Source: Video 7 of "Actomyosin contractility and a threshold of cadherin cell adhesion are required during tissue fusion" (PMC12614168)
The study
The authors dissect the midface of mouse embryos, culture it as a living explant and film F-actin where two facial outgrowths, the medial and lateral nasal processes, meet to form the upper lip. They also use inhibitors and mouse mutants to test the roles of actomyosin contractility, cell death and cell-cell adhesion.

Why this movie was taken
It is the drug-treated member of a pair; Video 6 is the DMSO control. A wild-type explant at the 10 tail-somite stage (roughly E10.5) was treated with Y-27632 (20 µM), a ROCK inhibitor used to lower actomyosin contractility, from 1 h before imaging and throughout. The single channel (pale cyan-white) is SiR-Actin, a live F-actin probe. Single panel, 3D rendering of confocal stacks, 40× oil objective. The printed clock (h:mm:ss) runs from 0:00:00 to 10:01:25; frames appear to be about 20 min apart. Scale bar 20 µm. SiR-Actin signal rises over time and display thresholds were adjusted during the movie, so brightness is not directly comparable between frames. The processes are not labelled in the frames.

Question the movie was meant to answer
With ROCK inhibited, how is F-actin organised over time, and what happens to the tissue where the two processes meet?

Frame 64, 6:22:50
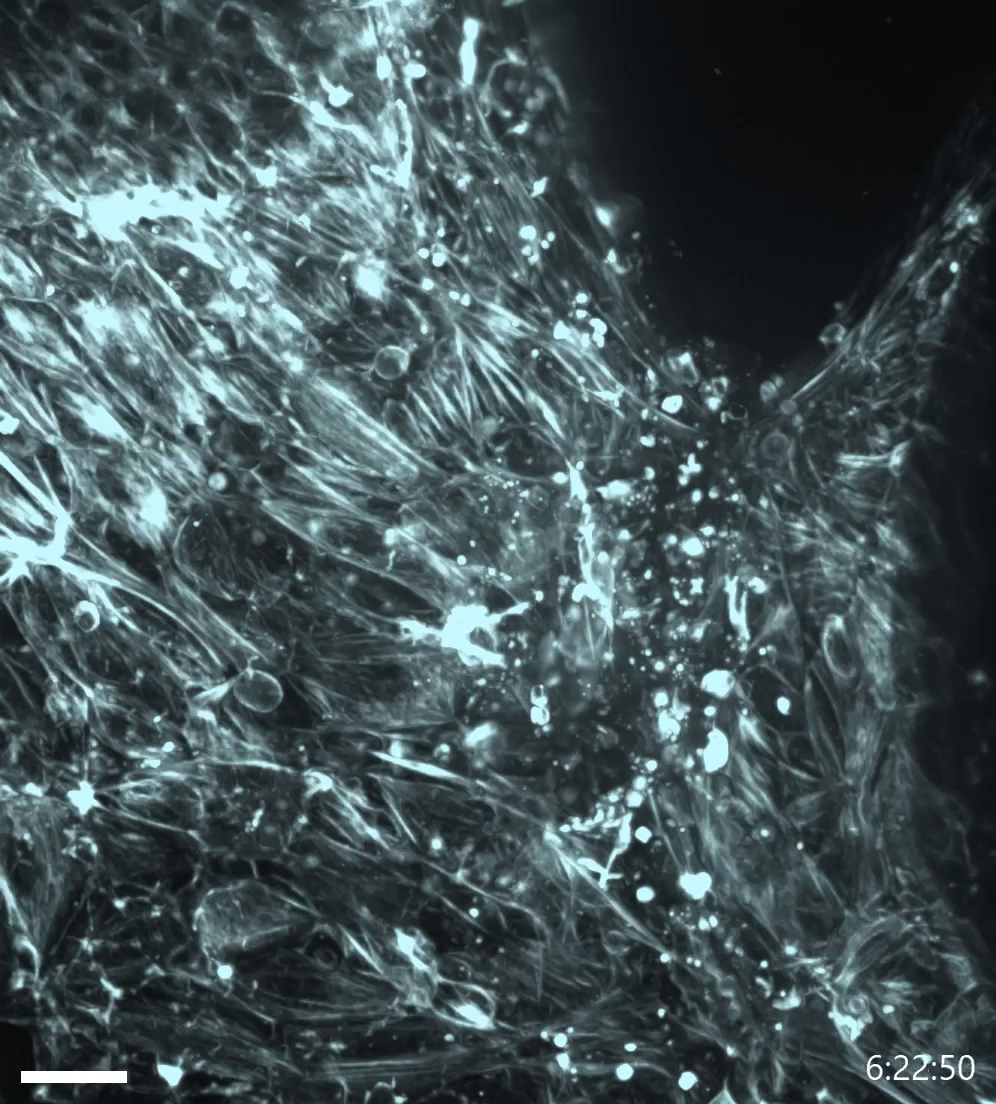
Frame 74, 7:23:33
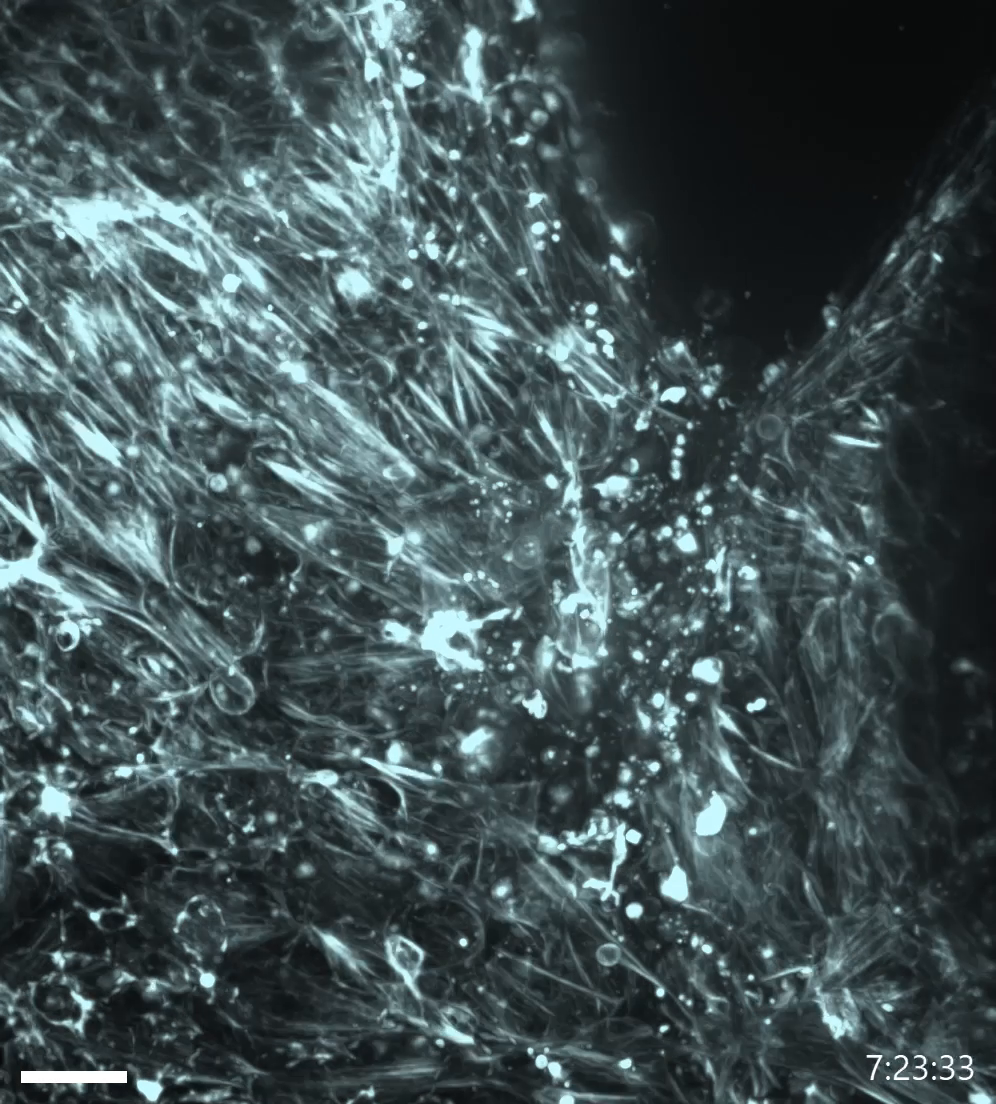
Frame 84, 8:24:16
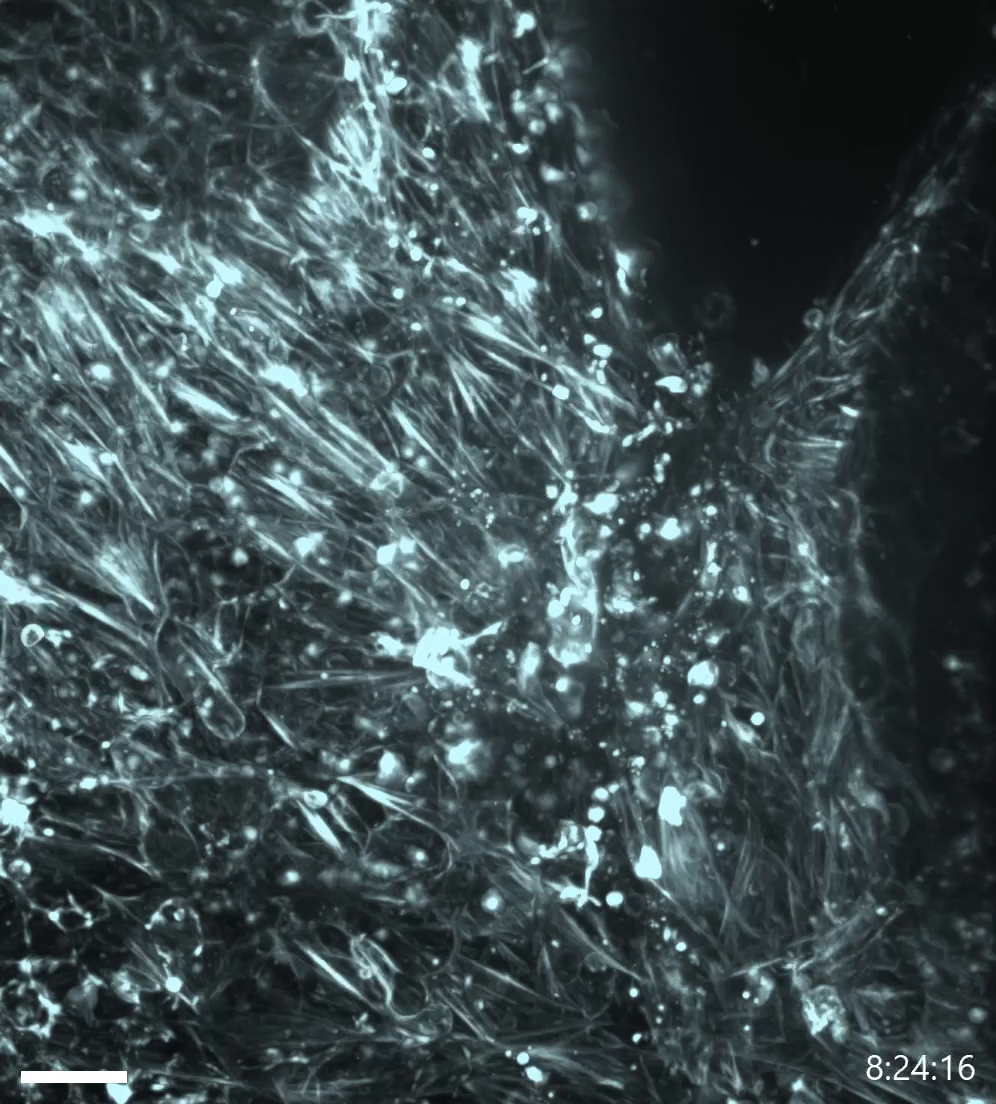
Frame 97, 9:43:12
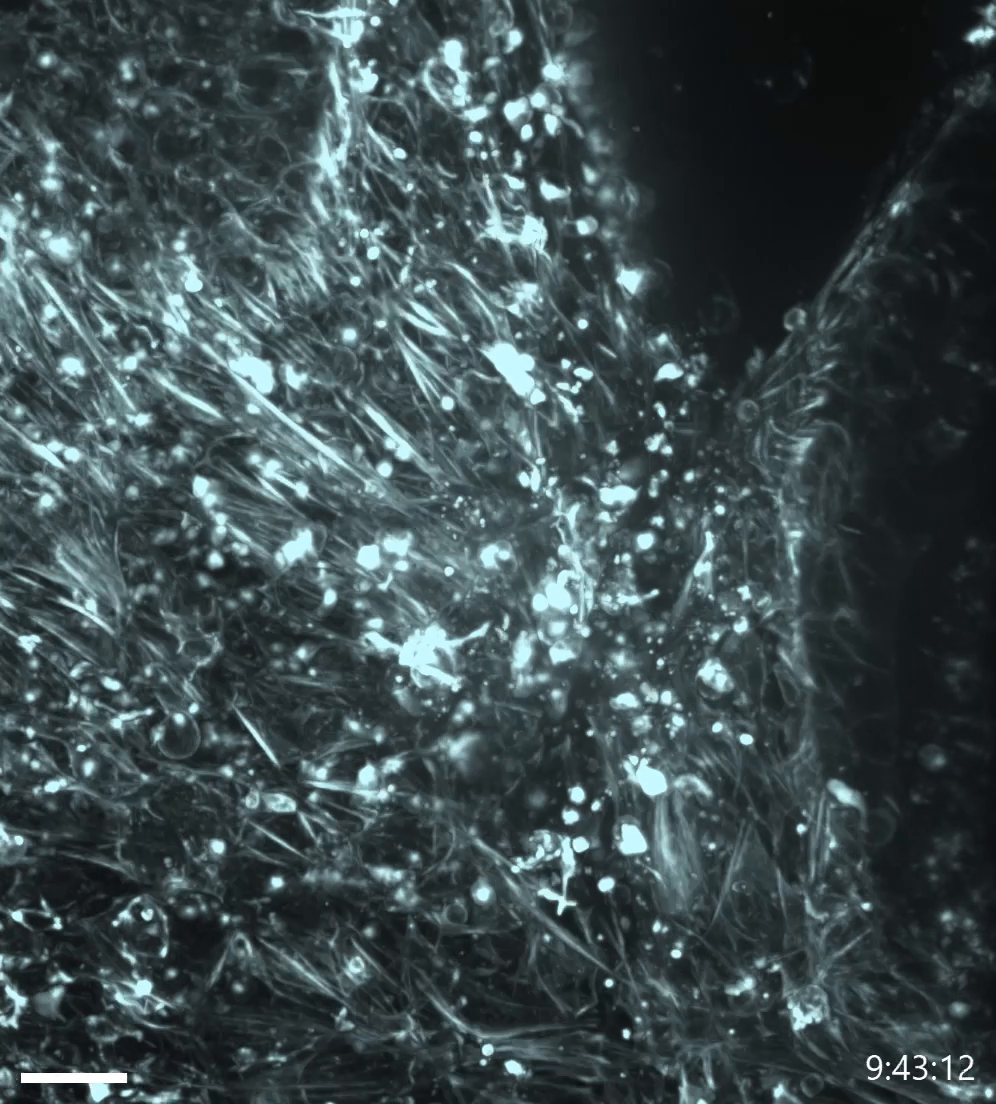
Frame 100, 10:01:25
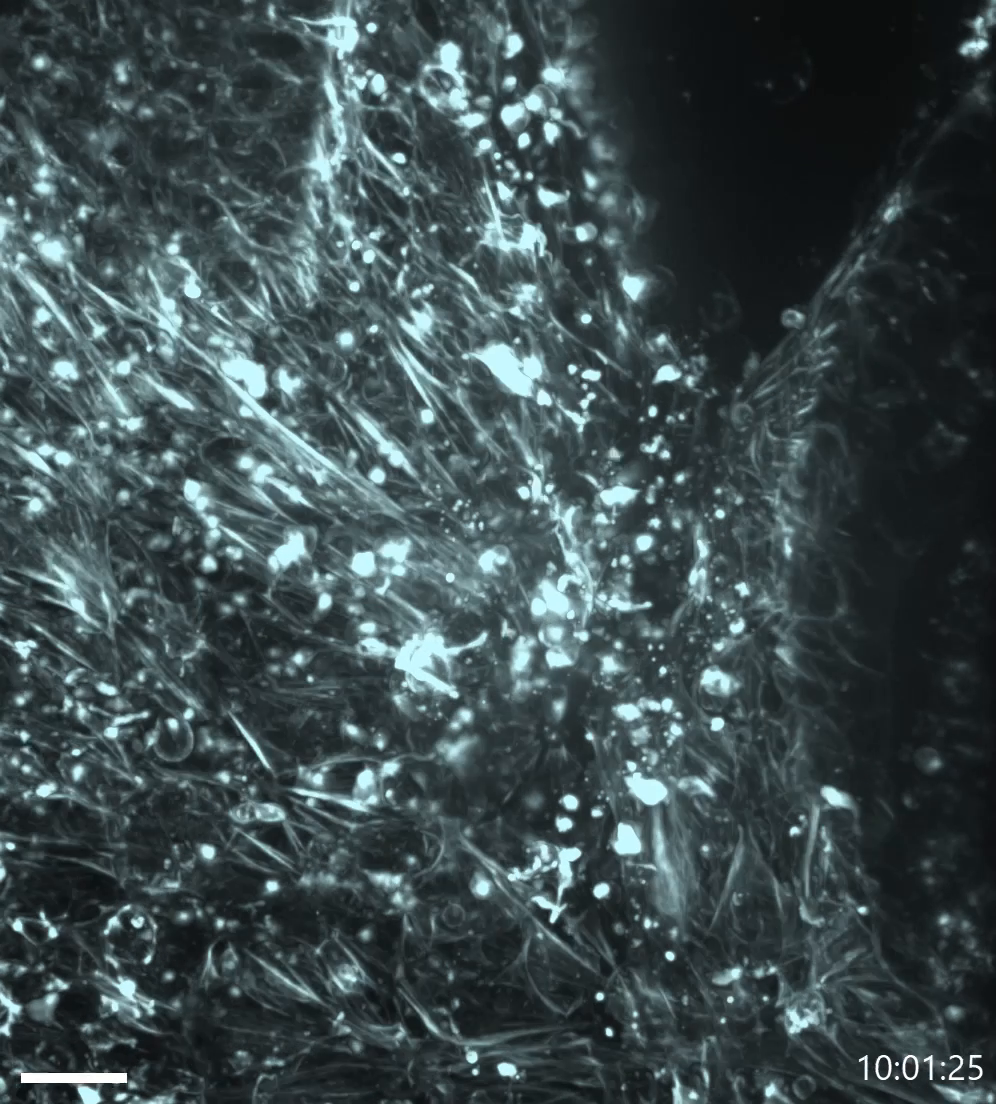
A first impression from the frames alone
The best candidate for a drug-treated seam bundle gathers a fan of sheet bundles at its tip, then ends as a cluster of rounded bodies. Seen: from about 6:35 to 8:50 several bundles of the upper sheet converge like tent poles on the upper end of the streak. Over the same period its lower end changes from a ribbed, translucent rounded shape to a sac containing bright bodies, then by 9:07-10:01 to a clump of rounded bodies, while the tip fan becomes less distinct. The notes left the streak as seam actin or a collapsed cell. This sequence favours at least its lower part being one or more cells that die late while still attached to neighbours. Inference: a fragment of seam may have anchored sheet bundles locally and then failed by cell collapse instead of joining into a cable.

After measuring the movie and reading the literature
Actin fan at a streak within cell debris
In one drug-treated mouse lip explant, a few actin bundles meet at the tip of a bright streak that emerges from a debris-like heap, and a patch below it later fills with bright bodies; whether the bundles are attached there, and whether cells die there, was not tested.

The proposed mechanism could not be tested. There is one rendered view, no depth, no death or junction marker and no force measurement, and the event is one streak in one explant.

The explant was treated with a ROCK inhibitor. The reader proposed that a fragment of seam actin anchored bundles of the lateral sheet and then failed when its cells collapsed.

What is seen. Bundles meet the upper tip of the streak, best at frames 64-87, with one there by frames 51-58. The fan spans about 10 um. A count that recovers pasted-in fans gives 2-4 arms at frames 64-91, but only 2 of 23 time points reach p~0.05, uncorrected. A second score is kinder: the tip is close to the best nodes at frames 64 and 77. So the fan is visible but not clearly exceptional. Below it a striped patch brightens from 5-8% to 29% bright area, mainly by 7:24, while the strand above is still visible at the end. The patch changed before the fan faded, which does not fit its collapse releasing the fan.

What it most likely is. The streak emerges from a saturated heap of actin-bright bodies, which suggests a residue; saturation could also have hidden seam actin. A star-shaped body nearby has its own fan by eye. Bright nodes with at least five radial bundles number 22-33 of 86-109 per frame here and 35-46 of 88-112 in the one matched DMSO movie, little above random points in places. Round bright bodies in the treated sheet rise from 27 to 85. The control sheet also rises, 18 to 42, then falls back to 20; its box is half the size, so its peak density equals the treated late density. The contrast is sustained against transient, one explant each, and in the upper treated sheet a simpler count falls from 73 to 54. Calling the bodies dying cells is inference.

A tentative extra. Late on, the fan's node seems to shift 4-5 um toward the sheet while mid-streak stays put. Two of three trackings show it; one does not, and the streak's top also moves in the forward track.

The paper reports lost cables and death overlapping actin enrichment, not this event; Fig S1D shows the streak unmarked. The nearest opened paper describes actin-ringed extrusion in mouse palate explants. What is left as new is one small linear fan on a remnant, without a mechanism. The reader's collapse reading is not supported; attachment at the tip remains open.

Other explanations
R1. Reader: a seam fragment anchored bundles, then failed by cell collapse (about 7%). For: seam-parallel orientation, fan at tip, later bodies. Against: strand still visible at frame 100; patch base about 185 px (35 um) from the tip; the patch changed by 7:24 while the fan scored highest at 7:24-8:05, frames 74-81. Patches on the fan side moved toward, not away from, the tip over frames 64-91, with weak sheet matches (mean r 0.62).
R2. Real local anchorage, then the node parts from the streak (about 13%). For: node shift in two of three trackings, some bundles still on the node. Against: third tracking shows no shift, streak top moves too in the forward track, weak step 94-97.
R3. Seam actin buried in the heap, without a collapse (about 10%). For: orientation. Against: it looks continuous with the clump. Needs junction and myosin markers.
R4. Depth or rendering overlap makes the fan or patch (about 10%). For: one rendered view; sheet drifts -3.0 to -8.6 px per step, junction -3.4 to +1.0. Against: sheet sharpness flat at 0.102-0.109, which excludes gross refocus only.

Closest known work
PMC12614168 (opened): same movie; loss of cables and overlap of death with F-actin enrichment, not this event. PMC4388528 (opened, passages; the nearest): mouse palate explants in which actin-ringed rosettes squeeze out cells, fewer under blebbistatin or cytochalasin D. Same kind of fusing epithelium; differs in tissue and in showing a ring, not a linear fan on a remnant. PMC6658619 (opened, passages): fly leg dying cells keep adhesions early and pull on neighbours by an apico-basal myosin cable, tested by laser cuts; here neither death nor force was tested. PMC9188751 (abstract only): palate seam apoptosis and extrusion are dispensable. Left as new: only one example of a small linear fan at a streak tip under ROCK inhibition, with no mechanism.

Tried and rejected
Radial-convergence index: tip mostly unremarkable, 99th and 95th percentile best offset at frames 84 and 87; missed the star's visible fan, so its nulls do not count. Line-fit fan count: p=0.004 at frame 77 but missed its synthetic fan. Row-contrast persistence: control columns nearly as high. Patch motion as recoil: sheet matches too weak. My earlier wording that the control sheet shows no rise in bodies was wrong: it rises from 18 to 42 and falls back. Searches 25, 26, 28, 31, 32, 34 and 38 gave no title or abstract describing a linear stress-fibre fan on a dying cell in lip or palate fusion; that is a limited search.

